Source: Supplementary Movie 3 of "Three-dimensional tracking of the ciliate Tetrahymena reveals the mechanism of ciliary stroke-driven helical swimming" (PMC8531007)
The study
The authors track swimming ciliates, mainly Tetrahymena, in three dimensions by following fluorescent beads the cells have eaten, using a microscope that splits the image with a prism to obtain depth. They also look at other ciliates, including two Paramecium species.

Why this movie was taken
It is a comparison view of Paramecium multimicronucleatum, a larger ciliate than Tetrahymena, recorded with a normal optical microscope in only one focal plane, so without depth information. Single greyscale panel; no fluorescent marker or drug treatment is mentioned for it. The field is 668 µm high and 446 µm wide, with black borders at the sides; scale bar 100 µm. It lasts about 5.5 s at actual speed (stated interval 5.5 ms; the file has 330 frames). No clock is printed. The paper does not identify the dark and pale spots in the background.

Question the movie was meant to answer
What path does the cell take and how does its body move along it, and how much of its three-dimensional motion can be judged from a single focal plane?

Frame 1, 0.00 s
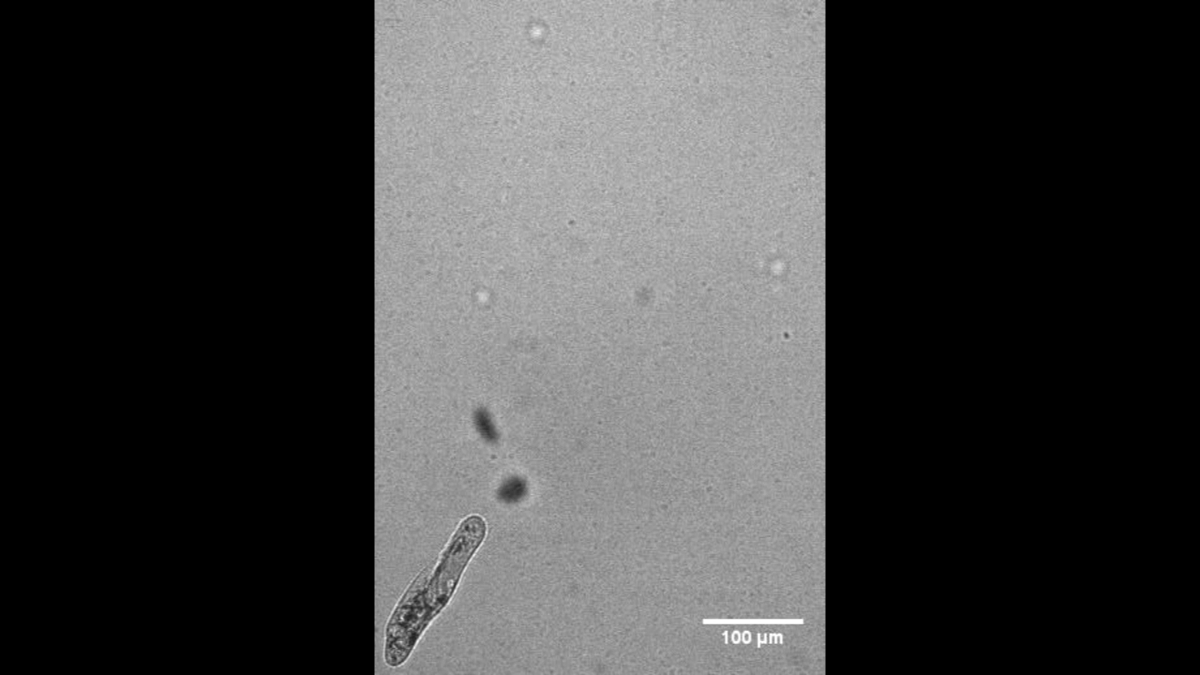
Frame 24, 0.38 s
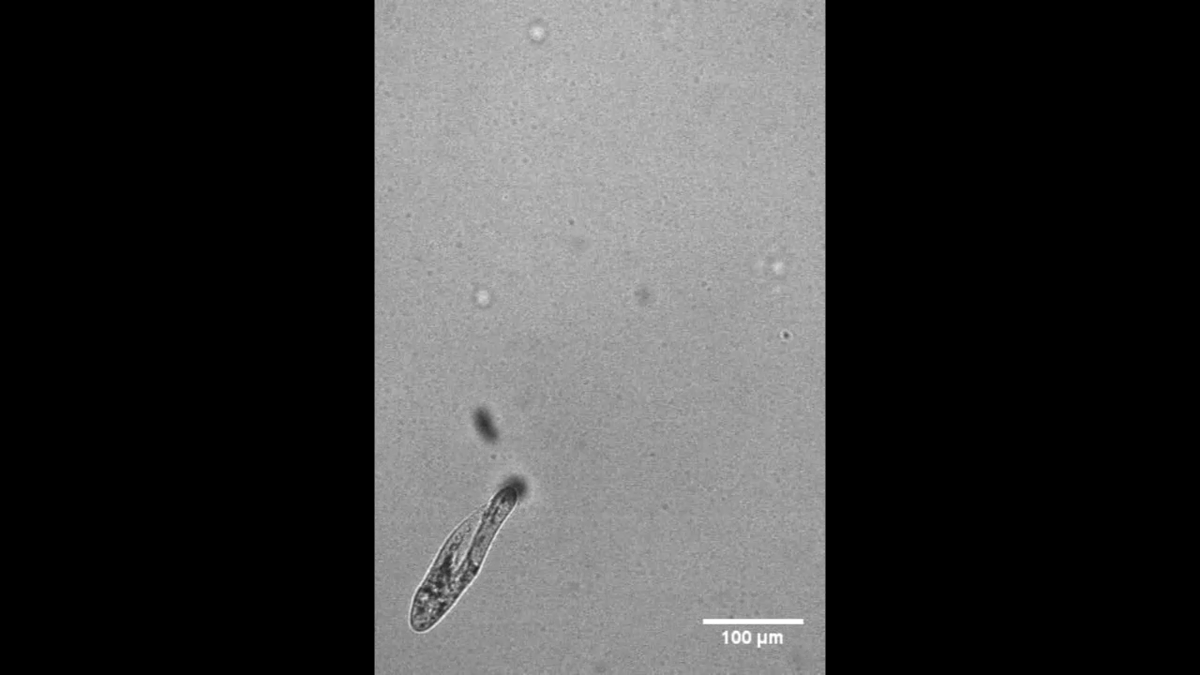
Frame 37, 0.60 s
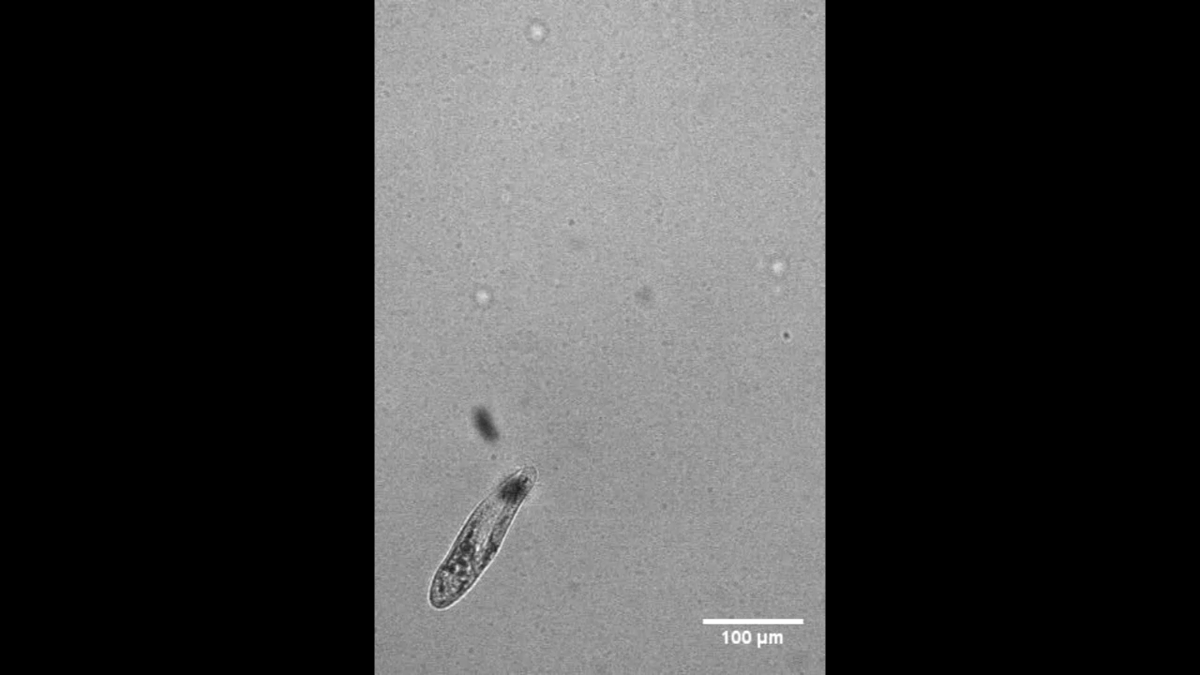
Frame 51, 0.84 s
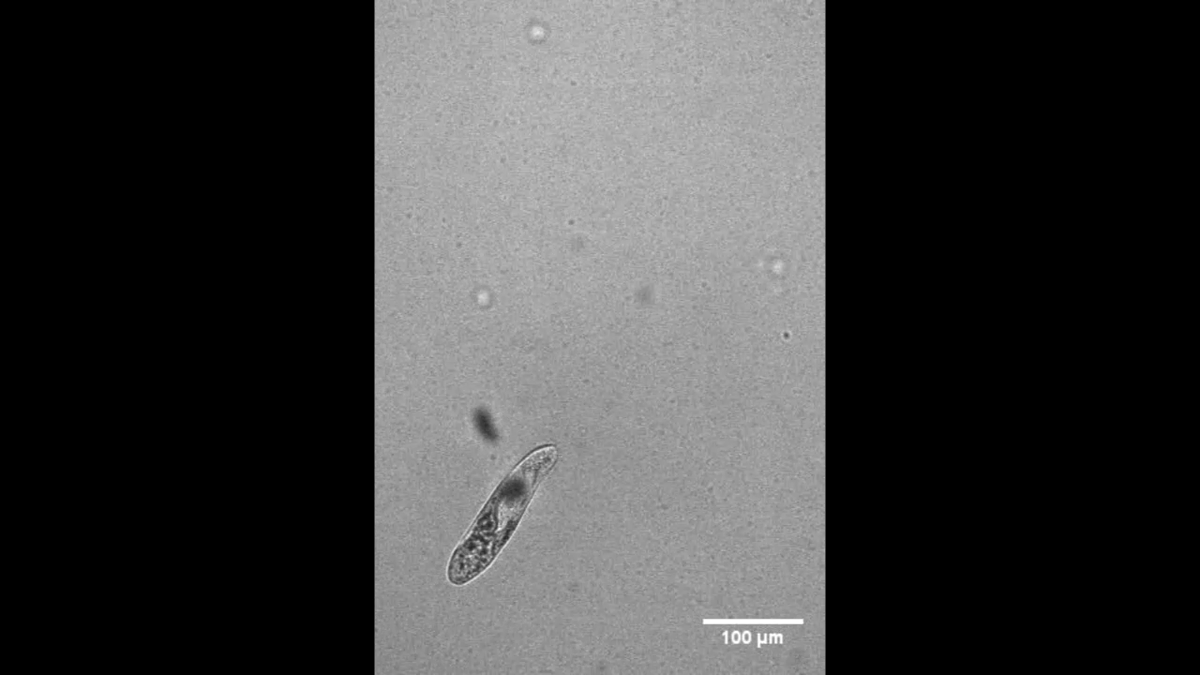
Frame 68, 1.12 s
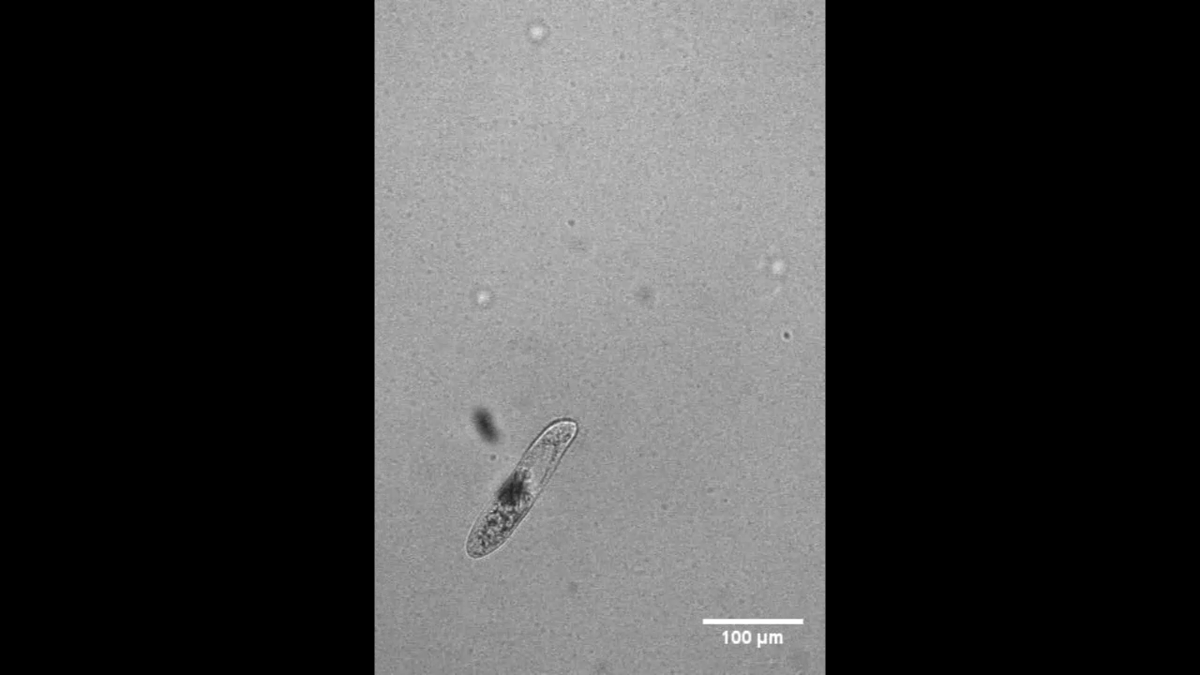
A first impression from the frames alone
The long axis is not tangent to the path: the body's yaw lags the travel direction by about a fifth of a turn, giving cyclic sideslip. Frames, my rough readings from the contact sheets: mid-body travel direction, measured from the long side of the field, falls from about 40-45° near 0.3 s to about 20° near 2.8 s, then returns to about 45° near 5.0-5.2 s. The body axis is most inclined later (about 37-38° near 1 s) and least inclined near 3.5-4 s (about 24°). The axis therefore lags by roughly 0.8-1 s of a cycle of about 4.8 s. The cell slips up to about 10° to one side early and late, and to the other near 2.2-2.9 s. The notes record separate sideslips but not this phase relation. Inference: thrust and body axis are misaligned, and the anterior leans outward from the helix axis as the cell circles. A stiff cell that simply followed its nose would show no such lag.

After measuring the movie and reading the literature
One slow Paramecium does not point where it goes
In this one slow Paramecium, filmed for little more than one turn of its corkscrew path, the body points up to about 10 degrees to one side and then the other of its direction of travel; the cause was not tested.

What cannot be shown comes first: this is one cell, filmed for about 1.15 cycles in one focal plane. Neither the cause nor the 3D geometry was tested, and the one other movie measured (Tetrahymena) shows no lag.

A Paramecium rolls as it swims, so its path is a corkscrew. The first reader saw that the body does not lie along the path and that its heading trails its direction of travel. I segmented all 330 frames and measured the axis in three ways.

In this cell the observation holds. Mid-body travel direction swings from about 45° down to 21.5° at 2.75 s and back; the axis swings only 3.5-5.5° either side of its mean and is least inclined near 3.65 s. Slip goes from about +10° to -8° and back to +10°. Axis noise is under half a degree. The internal pattern repeats after about 4.7 s, an independent roll period. The lag is smaller than claimed: the minima are 0.9 s apart, but over the whole cycle it is 0.42-0.63 s, 32-48°, about an eighth of a turn. It survives without the frames that overlap the dark blob. Earlier free-period fits were unstable.

The likely meaning is ordinary. Points of a body turning about an outside axis move in different directions. For the tip-to-tip axis the lag is 6° at the rear, 46° at mid-body and 65° at the front. These points lie on the fitted axis, so this restates its turning; it shows that the lag depends on the reference point. With the PCA axis the rear still slips by up to 8°. An outward lean of the front is inferred; misaligned thrust is untested. An offset of 6-7° between velocity and outline axis would account for the fitted lag, but a 6° outline wobble could imitate up to 36° of lag, and all three axes come from one silhouette. Speed varied from 77 to 133 µm/s, which a steady helix does not explain. The cell was slow, about 105 µm/s, against 727 µm/s for the authors' example.

The source paper never compares body axis with velocity. The nearest work I opened measures the inclined, circling axis but assumes velocity along it. What is left as new is one phase measurement in one cell: real, small and of a known kind.

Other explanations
(1) Outline asymmetry: the projected outline of a grooved cell wobbles as it rolls. For: in a simulation, a 6° rolling bias on an axis that follows the path gives up to 36° of false lag and cuts axis amplitude to 4°, close to the PCA values measured here; about 6.7° would match. Against: mean-smoothed axes agree to about 3°, and a 4° bias gives at most 23°. But all three axes come from one silhouette and could share a bias; no 3D shape was fitted. About 20% as the whole explanation; partly a matter of definition, since an asymmetric cell has no unique long axis. (2) Background blob distorting frames about 24-130: the lag persists in frames 132 on, 0.57-0.63 s. Rejected. (3) Drift or stage movement: background spots look sharp in the median image, judged by eye, not tracked. Unlikely. (4) A change of heading, for instance near a surface, in a slow cell. For: 1.15 cycles, uneven speed. Against: full roll with a matching image after 4.7 s. Not excluded; may contribute. (5) Body bending: the outline recurs with roll phase, so it looks like fixed shape seen from different sides; not tested separately.

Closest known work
Nearest, PMC9946239 (opened): in 20 selected trajectories of Paramecium the fitted orientation oscillates sinusoidally, 13 ± 6.4°, at about 1 cycle/s, groove facing the spiral axis. Same: body axis inclined to and circling the helix axis. Different: its model assumes velocity along the long axis (which predicts zero lag), and the passages read do not compare the two. Left as new: one axis-to-velocity phase and sideslip measurement in one slow P. multimicronucleatum. PMC8208649 (opened): review of the wide spiral with oral side inward, after Jennings and Bullington; no phase in the passages read. PMC4541324 (opened): P. multimicronucleatum helical tracks, 'mostly along the anterior direction', 2.4 mm/s; no sideslip in the passages read. PMC8187229 (opened): simulated spherical ciliated swimmers, body axis at an angle to the helix axis. PMC7617974 (opened): Chlamydomonas helical swimming. PMC8531007: source. Crenshaw 1989 (PMC1280601) and Jung et al. 2014 (PMC3907369) could not be opened, so prior report there or in older literature is not excluded. That velocity need not follow the long axis in helical swimming is established knowledge.

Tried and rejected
A first texture-variance mask was too loose and took in disturbed fluid; replaced. Sinusoid fits with free period on image x ran to 5.5-8 s with lags from -3 to 56° depending on axis and body point; these went against a stable lag, and I replaced them with the independent roll period and the direction perpendicular to mean travel. With that method lateral-position fits at 4.4-5.2 s gave mid-body lags of 30-43°. The one-fifth-turn lag was rejected as a whole-cycle value. A first Movie 1 script returned nothing; rerun. Not done: tracking of background particles, fit of a 3D cell shape, direct test of a constant body-frame velocity, measurement in Movies 4 and 5.

